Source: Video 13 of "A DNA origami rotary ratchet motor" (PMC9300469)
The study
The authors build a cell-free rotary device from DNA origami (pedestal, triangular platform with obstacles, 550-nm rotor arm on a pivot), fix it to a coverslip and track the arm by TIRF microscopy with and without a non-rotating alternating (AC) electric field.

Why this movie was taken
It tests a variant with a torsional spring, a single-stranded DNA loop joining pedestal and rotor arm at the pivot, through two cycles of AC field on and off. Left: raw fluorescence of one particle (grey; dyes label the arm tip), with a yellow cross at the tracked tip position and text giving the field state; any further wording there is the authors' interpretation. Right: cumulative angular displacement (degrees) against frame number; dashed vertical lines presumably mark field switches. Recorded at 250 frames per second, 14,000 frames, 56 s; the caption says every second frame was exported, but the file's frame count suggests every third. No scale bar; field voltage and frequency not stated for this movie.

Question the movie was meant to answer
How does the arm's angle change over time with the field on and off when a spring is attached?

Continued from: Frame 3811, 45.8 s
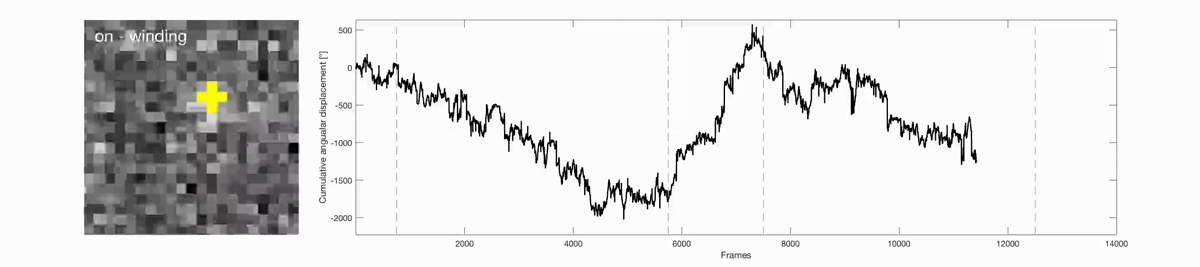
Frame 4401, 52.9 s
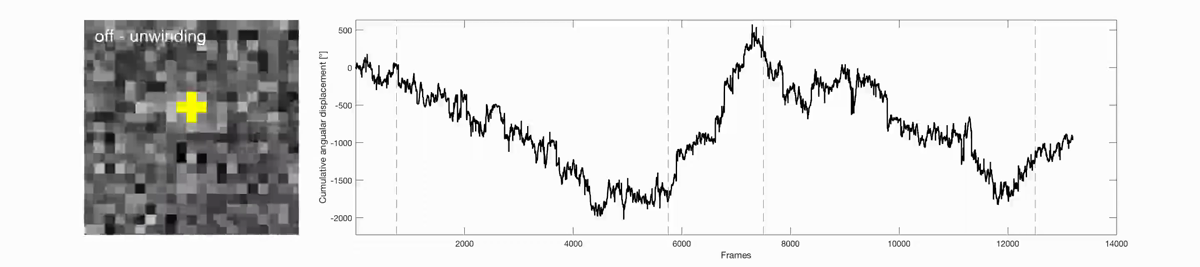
The driven arm winds to its deepest point of the second cycle, then starts unwinding before the field goes off. It falls from about −1250° to −1550° by 47 s and bottoms near −1820° at 47.2 s, five turns from its start. It lingers between roughly −1500° and −1800° for about a second and a half, dipping to −1780° once more at 48 s, then turns back and reaches roughly −1350° by 49.3 s, still labelled "on", and about −1200° at switch-off near 50 s.

The descent stops within about half a turn of the first cycle's lowest angles, which favours a loop torque that grows until it offsets the drive. The early recoil fits that torque helping backward hops, but a fading bias or a thermal run could also produce it.

With the field off, the arm gains only another 200–300°, through a dip, and ends near −950°. The tip moves from the bottom of the platform to one flank and then the top, so it is not stuck. This continues the return but is much weaker evidence than the first cycle's six-turn rewind, because switch-off did not start it.

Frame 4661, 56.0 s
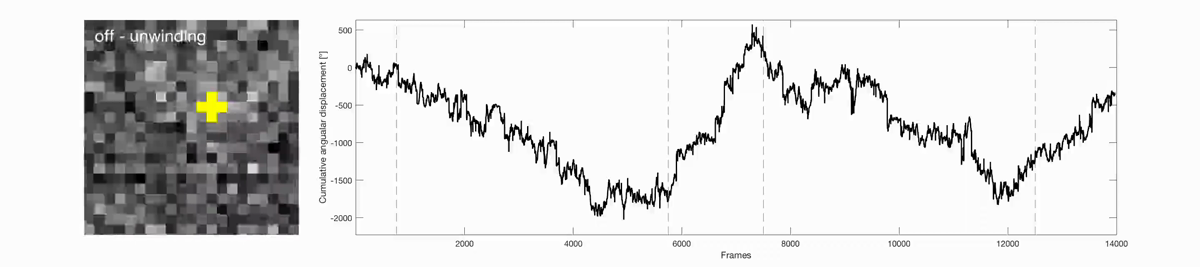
The undriven arm keeps unwinding, and by the end of the recording most of the second cycle's winding has been returned. A brief rise to about −640° near 53.3 s falls back to roughly −1000°. Around 54.2 s the arm then jumps to near −400°, and it mostly holds between about −350° and −550°, ending near −350°. The tip is found on both flanks and at the top of the platform, so the arm remains mobile, though the dim dye leaves the jump's path unresolved and a miscounted turn possible.

A burst followed by a dwell fits falling loop torque biasing thermal hops over obstacles. Since switch-off the arm has gained over two turns, and about four from its −1820° low, so I now find this cycle better evidence for stored energy than I judged at 52.9 s. It still stops about one turn short of 0°, and loop tension remains inferred. Two return strokes from one particle support a wind-and-release spring. In the study's spring-free voltage test (Supplementary Video 7), the arm wandered over little more than a turn, with no net return, in the 8 s after its field was removed; that makes chance drift less likely here, although that arm was tracked less than half the time.

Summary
This DNA origami motor is a cell-free Brownian ratchet: water molecules jostle the rotor arm over the platform's obstacles, and a non-rotating AC field probably biases those hops one way. A single-stranded DNA loop between pedestal and arm should lose conformational freedom as it winds and so pull the arm back.

Undriven at first, the arm wandered over about 450° around 0°. With the field on from 3 s, it wound unevenly to nearly −2000° (about 5.5 turns) by 18 s, at roughly 0.3 turns per second, then hovered between roughly −1400° and −2000°. After switch-off at 23 s it unwound in bursts and dwells, reaching 0° near 28 s and peaking near +570° at 29.2 s before falling back. The second drive, from 30 s, stalled from about 31.6 to 39 s, then wound to near −1800° by about 47.2 s. The arm began returning from about 48.5 s, before switch-off at 50 s, and ended near −350° at 56 s.

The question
Partly answered. With the field on, the arm's angle moves several turns negative, with large reversals and a plateau; with it off, the angle returns toward its start. The first cycle shows this best: the plateau from about 18.6 to 23 s, with almost no net turning, then the rewind of about six turns between 23 and 29.2 s. The full trace at 56.0 s shows a second, incomplete return of just over two turns after switch-off, which had begun with the field still on. A restoring torque from the loop is the likeliest cause, but it is inferred. A second spring recording (Supplementary Video 12) also returns, from about −1500° past 0°. A spring-free arm in Video 7 shows no net return in 8 s after its field is removed, although it is tracked less than half the time there. The tip is dim and intermittently tracked. Its position follows the plotted angle over short stretches, but the two drift apart by up to a full turn over the movie, so fractions of a turn as well as whole turns may be miscounted.

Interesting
1. The arm stopped winding about five turns in during both drives, and the second time recoiled while still driven. The Video 12 arm also wound no further than about −1670°. Loop torque may balance the field's bias there. I am moderately confident; obstacle trapping or a fading drive could also do it. Varying loop length and field strength should shift the plateau if balance is right.

2. Unwinding did not slow near 0° for more than half a second but ran on to +570°. Damping rules out momentum. In Video 12 the undriven arm wandered between about −360° and +760° after its rewind, so a slack loop with a free range of some three turns is a plausible explanation, as is a positive rest angle. A counting error is possible, and my confidence is low to moderate. Long undriven recordings, and winding in the opposite direction, would locate the rest angle.

3. The second drive stalled for about 7 s at angles the first had crossed in about 4 s. The Video 12 arm likewise made little progress for over 15 s, mostly between −400° and −900°, and then wound further, so such stalls are not a final balance. Temporary trapping, or a loop caught in another conformation, could interrupt the ratchet; chance is equally plausible. Many cycles on many particles with brighter tips would show whether stalls recur at fixed angles.

